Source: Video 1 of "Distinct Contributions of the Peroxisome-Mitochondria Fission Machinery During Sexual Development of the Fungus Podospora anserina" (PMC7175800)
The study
The authors delete the genes for two proteins of the organelle fission machinery, FIS1 and DNM1, and compare mitochondria and peroxisomes in mutant and wild-type cells, both in growing hyphae and during sexual development.

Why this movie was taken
It is the wild-type reference for mitochondria in living hyphae. The hypha, from a colony grown about 24 h at 27°C on M2 agarose, expresses IDH1-mCherry (red), a putative mitochondrial NAD(+)-dependent isocitrate dehydrogenase tagged at its own chromosomal locus. No fission gene is deleted here. Top panel: IDH1-mCherry alone. Bottom panel: the same field, IDH1-mCherry merged with bright field. Live confocal imaging with all channels collected simultaneously; 122 frames, printed clock in min:sec from 00:00 to 04:55 (about 2.4 s per frame if evenly spaced). Scale bar 5 µm.

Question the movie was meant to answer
What shape and arrangement do the IDH1-mCherry-labelled structures have in a growing wild-type hypha, and how, if at all, do they change over time?

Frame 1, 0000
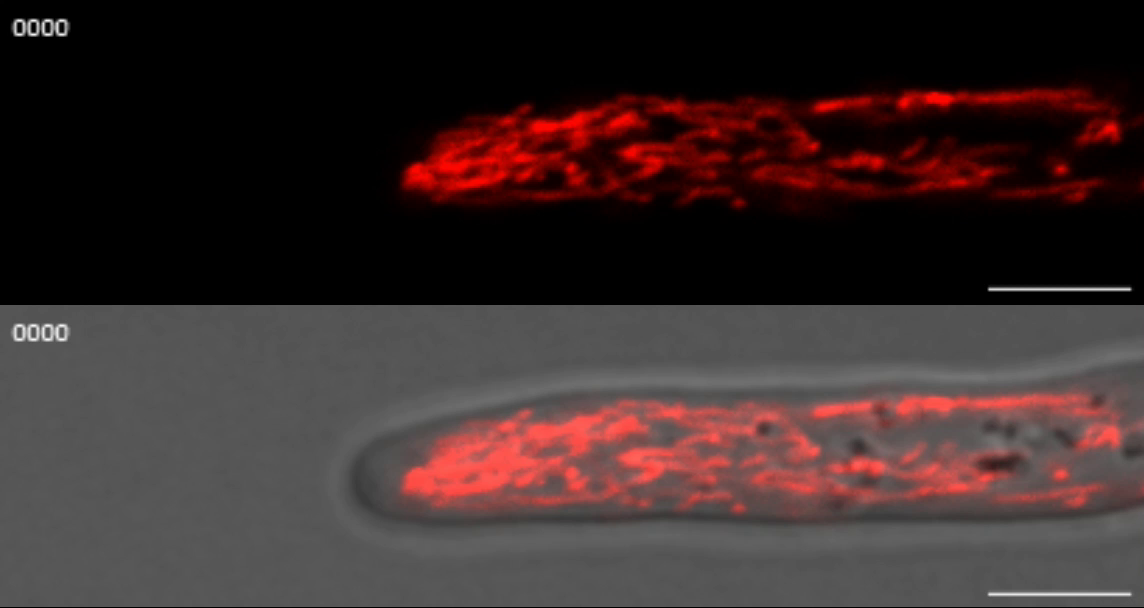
A *Podospora* hypha is a walled tube that extends only at its apex. Secretory vesicles, gathered at the tip by the Spitzenkörper in filamentous fungi generally, deliver membrane and wall-building enzymes there, while turgor drives expansion and the cytoplasm moves up behind. Mitochondria must keep pace with the tip, and their shape reflects a balance between fusion and division. In division, FIS1 is thought to help recruit the dynamin-related GTPase DNM1, which constricts the outer membrane. Both genes are intact here, so this hypha sets the baseline for the deletion mutants. IDH1-mCherry, expressed from its own locus, probably marks the mitochondrial matrix.

At the start, the labelled mitochondria are mostly slender threads aligned with the hyphal axis, with a few short or dot-like pieces that could be small mitochondria or threads passing out of the optical section. They pack most densely just behind the tip but leave roughly the last 2 µm of the apex free, a zone probably occupied by secretory vesicles. About 15 µm back they thin into strands along the cortex and lower side, around unlabelled spaces that may hold nuclei or vacuoles; the dark granules there are unidentified. The tapered apex suits a growing tip, but growth, fusion and division need later frames.

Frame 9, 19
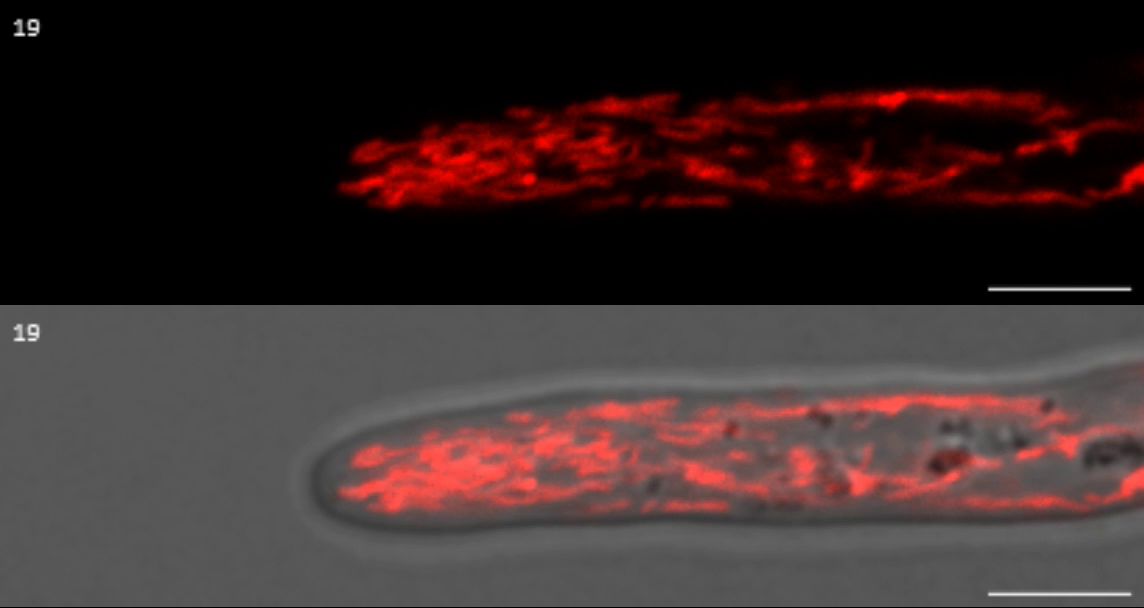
The hypha is growing: its apex advances steadily by about 1.3 µm in 19 s, roughly 4 µm/min, while the side walls farther back stay in place, so extension is confined to the tip. The cytoplasm moves up with it, carrying a cortical mitochondrial strand and several dark granules forward by about 1–2 µm.

The leading mitochondria advance faster than the apex, about 2.2 µm, which narrows the mitochondria-free zone from roughly 2 to 1 µm. That zone is therefore not a fixed exclusion boundary. Cytoplasmic flow probably carries most of the movement, with motor transport along microtubules a possible source of the extra advance; this marker cannot separate them.

The threads stay mostly slender and axial but rearrange within seconds, and one compact dot persists as it moves forward. Farther back, a branched-looking strand appears. Crossing threads or focus changes could produce it, so neither fusion nor division can be claimed.

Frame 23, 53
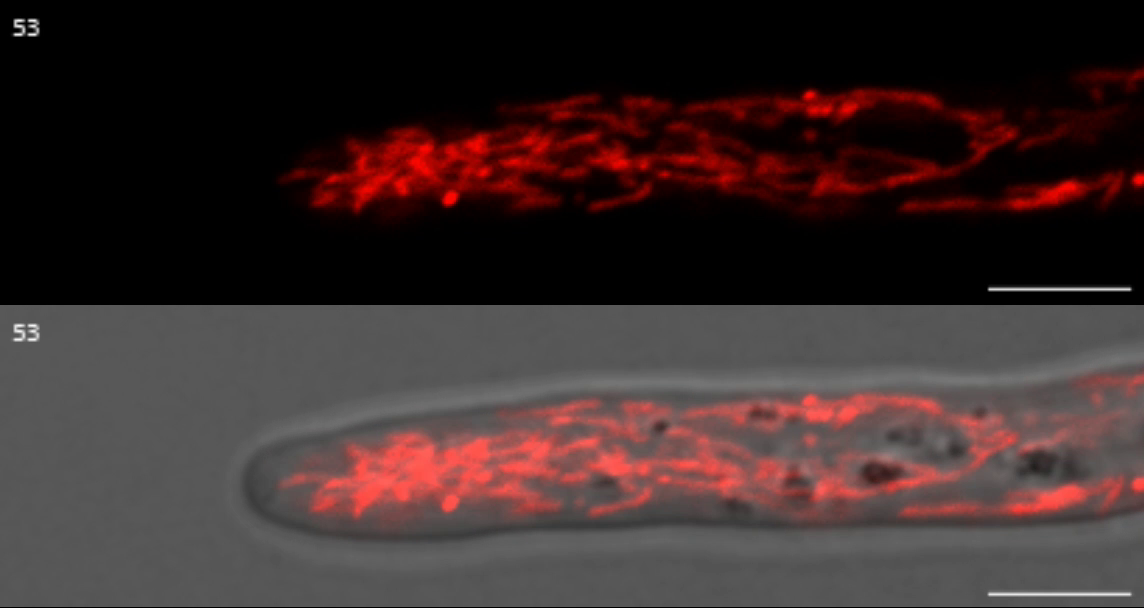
The hypha keeps extending at a near-constant rate: the apex gains about 2.4 µm in 34 s, again roughly 4 µm/min. The large dark granules farther back move forward about 2.5 µm, so cytoplasm and tip advance together. This supports bulk flow as the main carrier of the mitochondria.

At the front, individual mitochondria reshuffle on top of that flow. The mitochondria-free zone varies between about 1 and 2.5 µm, widening near 48 s before a faint thread again reaches toward the apex; movement out of focus could contribute. Vesicle crowding probably limits entry only loosely.

One round mitochondrion advances about 2.8 µm, slightly more than the apex, while shifting to the cell's edge. Its persistence makes it a probable compact organelle, but its origin is unseen. The branched-looking strand also travels forward with its junction intact, making a chance crossing less likely. Most mitochondria remain thread-like, with no clear fusion or division.

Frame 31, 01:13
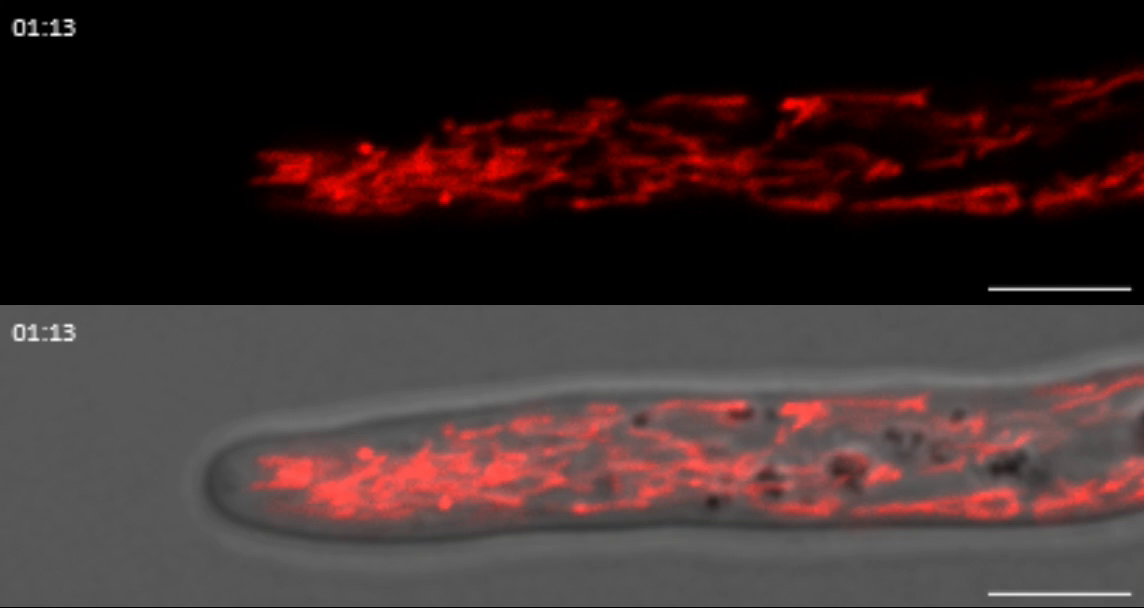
The hypha extends at an unchanged rate, its apex gaining about 1.3 µm in 20 s. Nearby dark granules advance about 0.7–1.2 µm, consistent with cytoplasm following the tip, though not as one uniform mass.

Mitochondria depart from that flow in both directions. A newly visible round one at the edge of the front cluster slips backward slightly by 01:03, then stays almost still while the apex moves on, so it is probably tethered or held by opposing forces. A lower cortical strand instead seems to advance about 2 µm, outpacing the granules; motor transport is plausible. The earlier round mitochondrion fades by 01:01, and whether the dot now near its old position is the same organelle is unclear.

The branched-looking strand farther back no longer holds together: its arms thin and separate into shorter threads. Fission could do this, but so could uncrossing or leaving the optical section. The lower strand now shows a narrow loop, perhaps folded or paired threads. The population stays predominantly thread-like.

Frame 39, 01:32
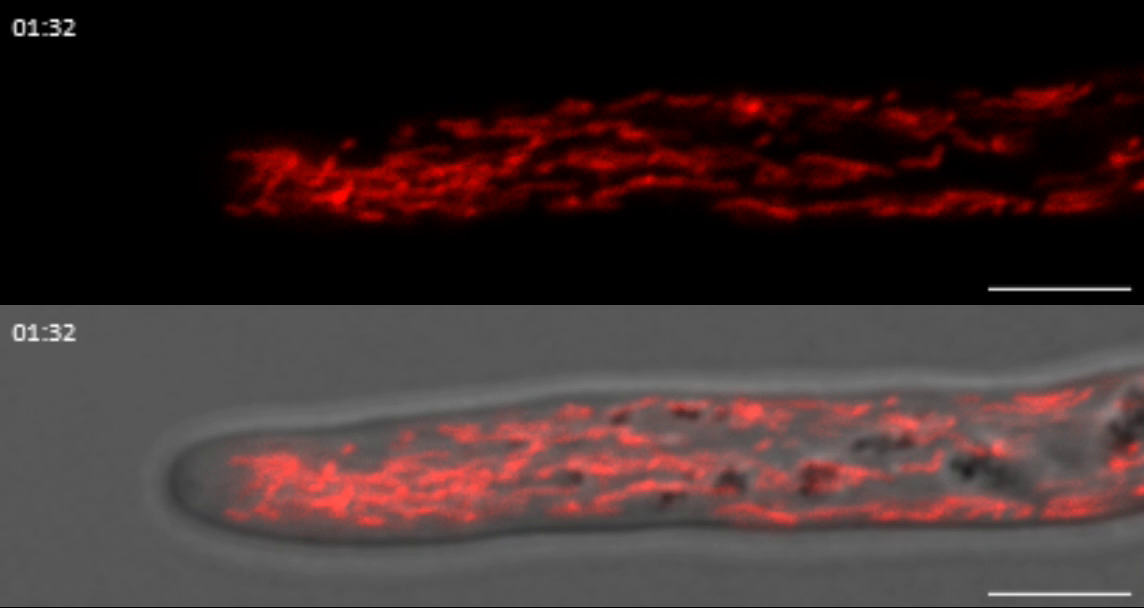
The tip keeps growing at about 4 µm/min, the apex gaining roughly 1.3 µm in 19 s, but the mitochondria follow it in steps. The front cluster advances about 1 µm by 01:20, then almost stops while the apex moves on, so the mitochondria-free zone shrinks slightly and then reopens to about 2 µm. Dark granules farther back advance about 0.7–1.8 µm, again broadly with the tip.

The clearest departure from bulk flow is a round mitochondrion at the lower edge of the cluster. If it is the same organelle throughout, it travels about 3.7 µm, nearly three times as far as the apex, in bursts with a pause near 01:25. That pattern favours active transport, probably by motors, over flow alone. By 01:32 the bright spot is irregular and touches neighbouring threads; fusion, reshaping or overlap could each explain this.

The supposedly tethered mitochondrion fades by 01:20, so lasting tethering remains unproven. The lower loop is no longer resolved, and the population stays thread-like and axial.

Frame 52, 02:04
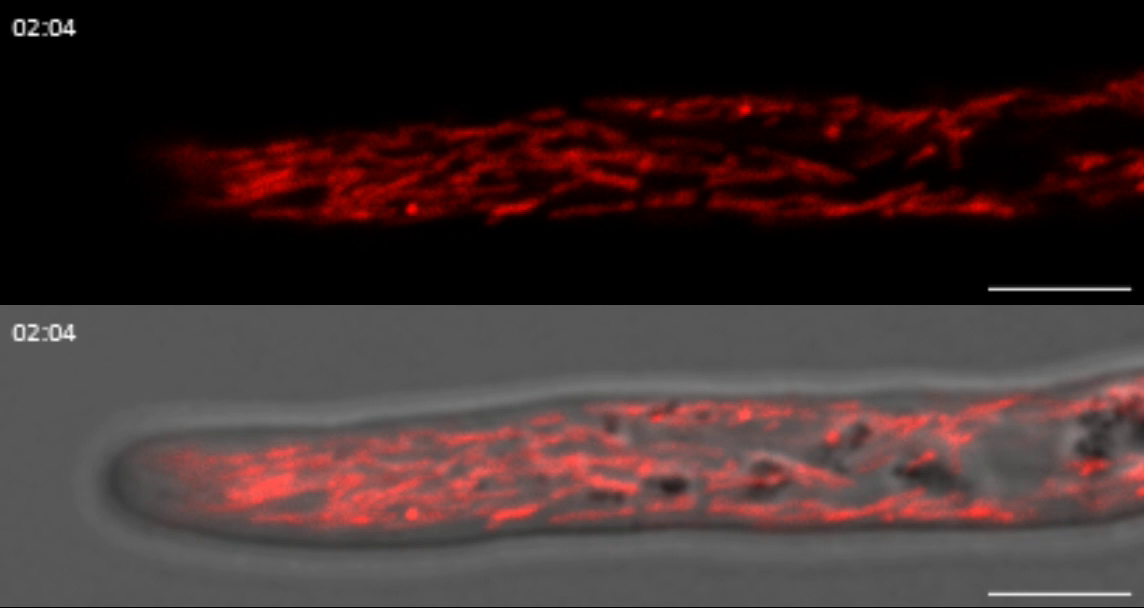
The hypha still extends at about 4 µm/min, its apex gaining roughly 2.2 µm in 32 s, but its mitochondrial front does not follow smoothly. Bright threads surge to about 1.2 µm from the apex by 01:42, then the sharply labelled front slips back about 1 µm by 01:59. Backward transport is possible, but dim signal now ahead suggests some leading mitochondria simply lie out of focus.

The burst-moving round mitochondrion is distinct again at 01:37, making overlap likelier than fusion for its earlier contact; it is then lost. Another round one at the lower cortex advances about 0.7 µm over the last 10 s, matching tip speed, so flow alone could carry it.

Farther back, a smooth, unlabelled rounded body about 2.5 µm across, probably a vacuole or nucleus, moves forward with the dark granules. A mitochondrion lies crosswise at its front edge and travels with it, suggesting that large organelles locally bend the axial array. The population remains thread-like, with no clear fission.

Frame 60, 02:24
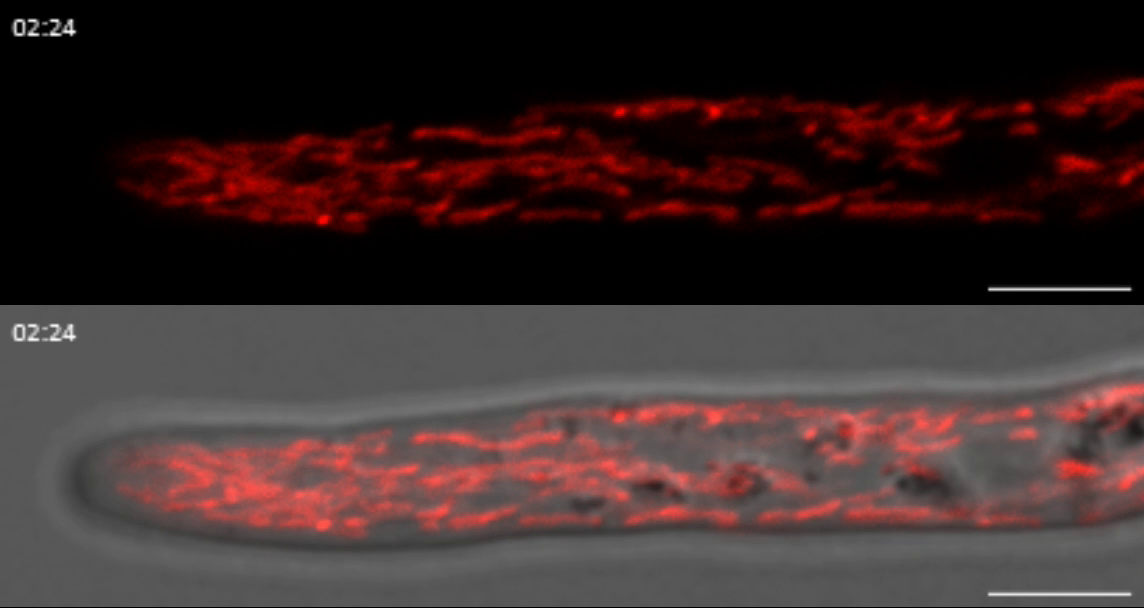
The hypha keeps extending at about 4 µm/min, its apex gaining roughly 1.3 µm in 20 s, but one mitochondrion shows transport beyond that growth. The round mitochondrion at the lower cortex advances about 2.6 µm by 02:11, at roughly 0.4 µm/s or over five times tip speed, then slows and nearly stops at the cell edge while the apex moves on. Flow alone, allowed for it in the last note, now looks insufficient; a motor-driven run ending in detachment or cortical anchoring is more likely, though neither is visible directly.

Thread-like mitochondria also refill the dim zone ahead, reaching about 1.6 µm from the apex, as the dense front bundle loosens into a finer mesh by 02:16. Refocusing of threads already there may contribute. Several large granules farther back advance only about 0.3–0.7 µm, so the cytoplasm does not follow the tip uniformly. Mitochondria curve around one granule, suggesting a local obstacle or contact. Gaps now divide the lower cortical strand, but fission cannot be distinguished from threads leaving focus.

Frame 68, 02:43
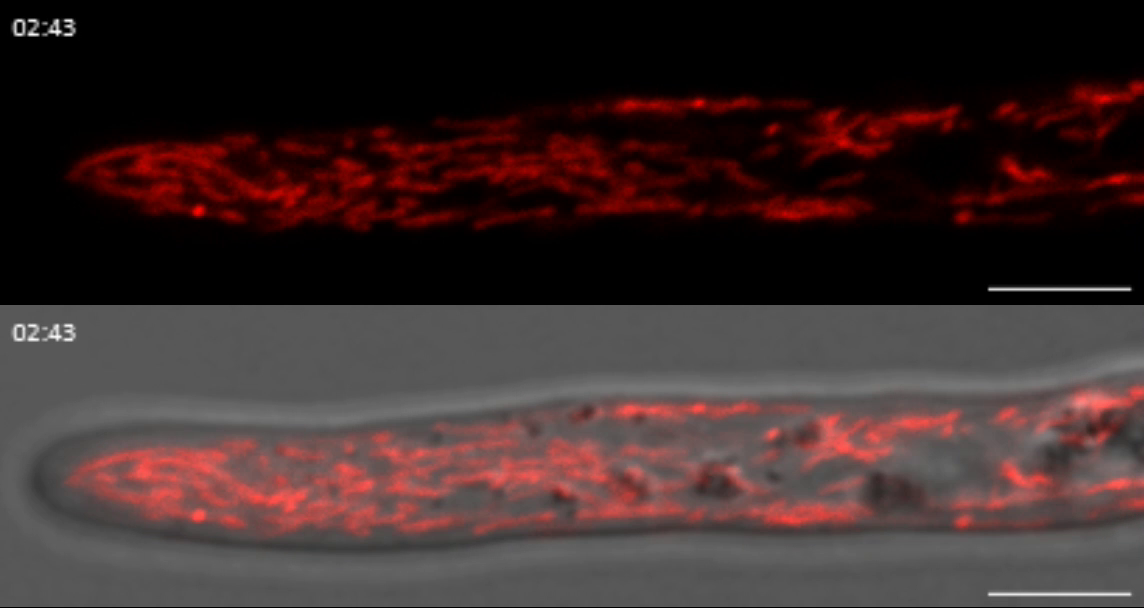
The hypha keeps extending at about 4 µm/min, its apex gaining roughly 1.3 µm in 19 s, while the round mitochondrion at the lower cortex starts moving again. If it is the same organelle, it covers about 3.4 µm between 02:26 and 02:36, at roughly 0.34 µm/s, then drops back to near tip speed. Its earlier stop was therefore a pause rather than lasting anchoring, and nearby granules advance only about 1 µm, so flow alone cannot explain it. Repeated engagement with a motor is likely.

The leading threads hesitate until about 02:36, letting the free zone widen to around 2 µm, then advance to within about 1.1 µm of the apex. They form a wedge converging on the tip, perhaps along microtubules focused there.

Farther back, the lower cortical strand loses a segment of nearly 2 µm by 02:26, and the gap later widens. Fission need not remove a stretch of thread, so separating overlaps or loss of focus are likelier. The population remains thread-like.

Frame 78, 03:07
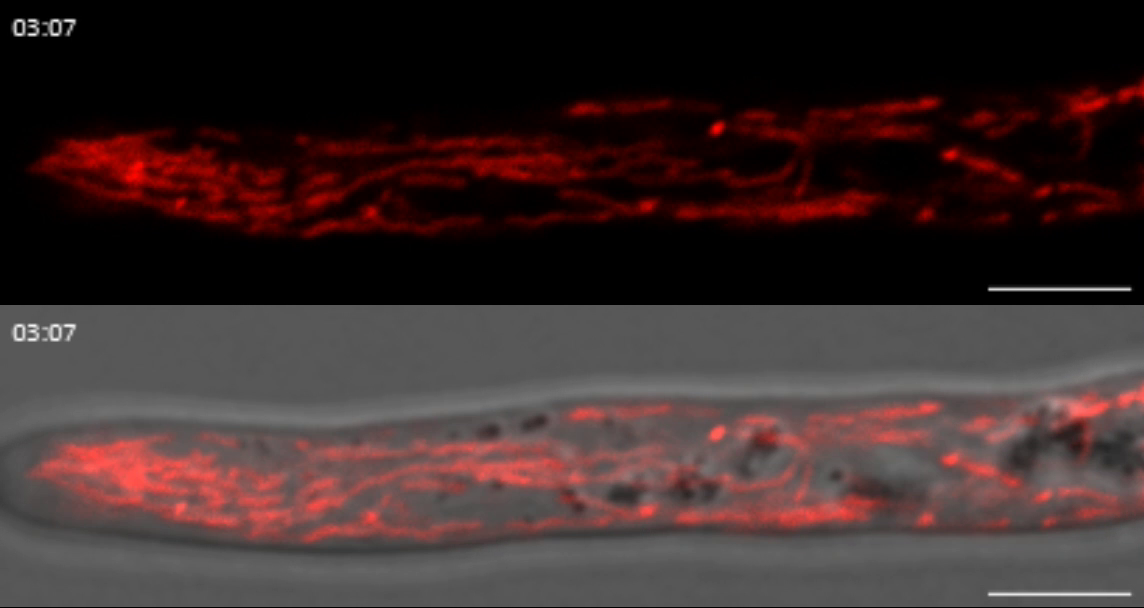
The hypha's cytoplasm stops following its tip as one body. The apex keeps extending at about 4 µm/min until it leaves the field near 03:00. Meanwhile several granules inside the hypha gain only about 0.1–0.2 µm in 24 s and one slips back about 0.3 µm, whereas two granules under the upper cortex gain about 1.1–1.7 µm. Flow therefore differs across the hypha, and the mitochondria around the stalled granules gain only about 0.5 µm. What holds the inner cytoplasm is not visible.

Round mitochondria move in opposite directions. One, first distinct near the apex at 02:48, travels about 1.1 µm backward by 03:00 before merging visually with neighbouring threads. This exceeds any granule's slip, so retrograde motor transport is plausible, but nearby threads also drift back until 02:53 and local backflow could contribute. The lower cortical one advances about 1 µm by 02:53, then slips back about 0.4 µm. A third, farther back, gains about 2 µm, but an upper cortical granule advances about 1.5 µm, so flow may carry it.

Leading threads stay about 1.4–1.8 µm behind the apex while it is in view. Behind them, the mesh gives way to longer, straighter threads, some spanning several micrometres and bending around a smooth, unlabelled region, probably a nucleus or vacuole. Cytoskeletal alignment is plausible, as is fusion or refocusing; no joining event is visible.

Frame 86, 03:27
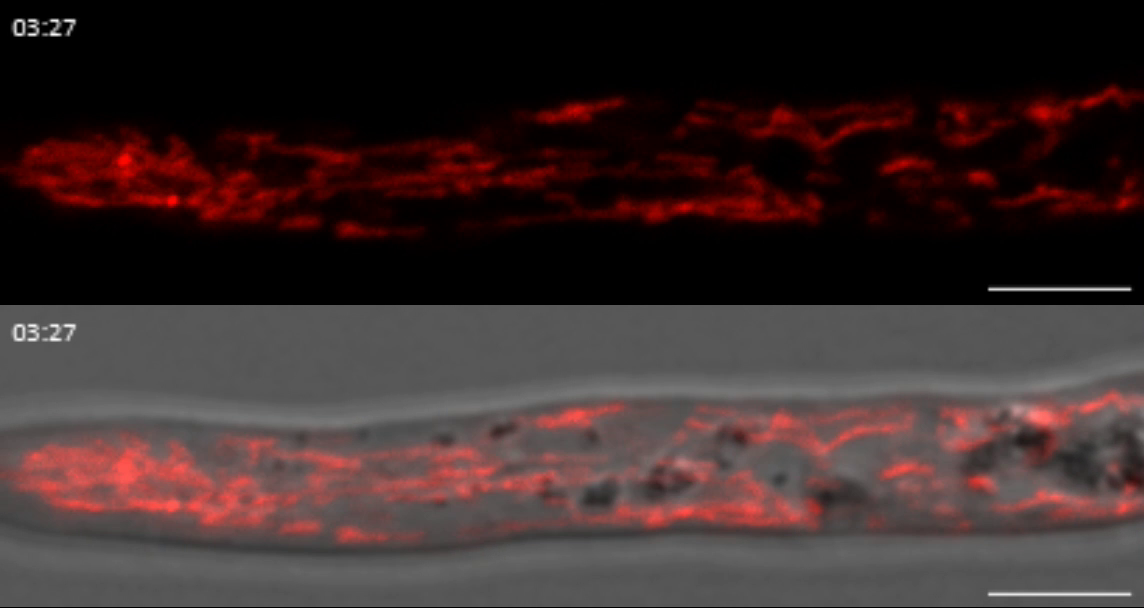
The cytoplasm gets moving again. The inner granules that had stalled gain about 0.7–0.9 µm in 20 s and the upper cortical ones about 1–1.6 µm, presumably drawn by a tip still growing beyond the field. A tiny dark spot within a smooth, rounded body about 2 µm across gains about 1.9 µm, much of it in one early step. That pairing, and a size close to the 2.1 µm reported for nuclei in *P. anserina* trichogynes (PMC13556228), suggest a nucleus with its nucleolus, though a vacuole with an inclusion is possible.

Mitochondria reshape around this body. Around 03:15–03:22 short threads stand crosswise off the lower bundle just ahead of it, then disappear by 03:27. By 03:20 threads near the upper cortex bend into a V in the cytoplasm behind it, and the V then moves forward. The passing organelle probably deflects flexible threads, although cytoskeletal tracks could also bend. The rear end of the lower bundle advances about 1.2 µm by 03:15, then slows, another stepwise movement.

Near the front, the wedge becomes a broader, finely tangled cluster. A round mitochondrion at its lower edge gains only about 0.3 µm, if it is the same one, so it may be tethered. No fusion or fission is resolved.

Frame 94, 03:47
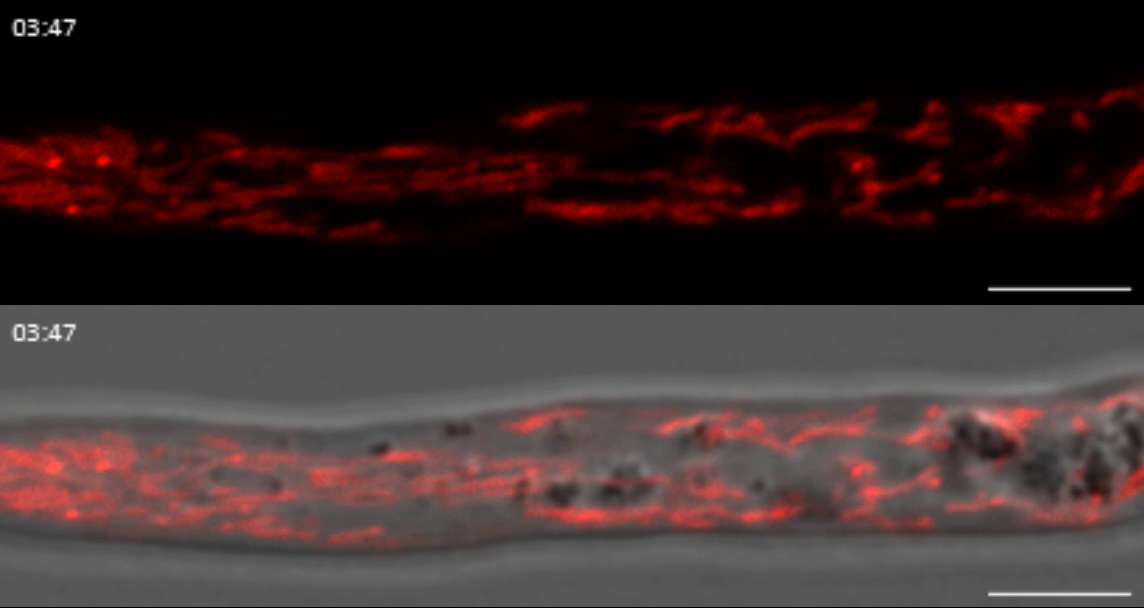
The mitochondrial array stays thread-like, but individual organelles pause, run and bend as the cytoplasm streams forward. Most large granules gain about 1.2–1.5 µm, whereas the small dark spot in the smooth, rounded body, the probable nucleolus, gains only about 0.8 µm. That body led the granules in the last interval and now lags, so large organelles do not simply ride a uniform flow.

A round mitochondrion at the lower edge of the front cluster creeps until about 03:37, then runs roughly 2.8 µm in 10 s. Nearby, another barely moves, so motors probably act on individual organelles. If it is the same organelle as at 03:27, the suggested tethering was at most a pause.

Behind the rounded body, short mitochondria reorient from axial to crosswise by 03:34. A bright round one behind them then becomes linked to this column by a thin bridge, faint at 03:39 and clear by 03:44. Fusion or tubule extension is plausible, but a thread tilting into focus would look the same. No division is resolved.

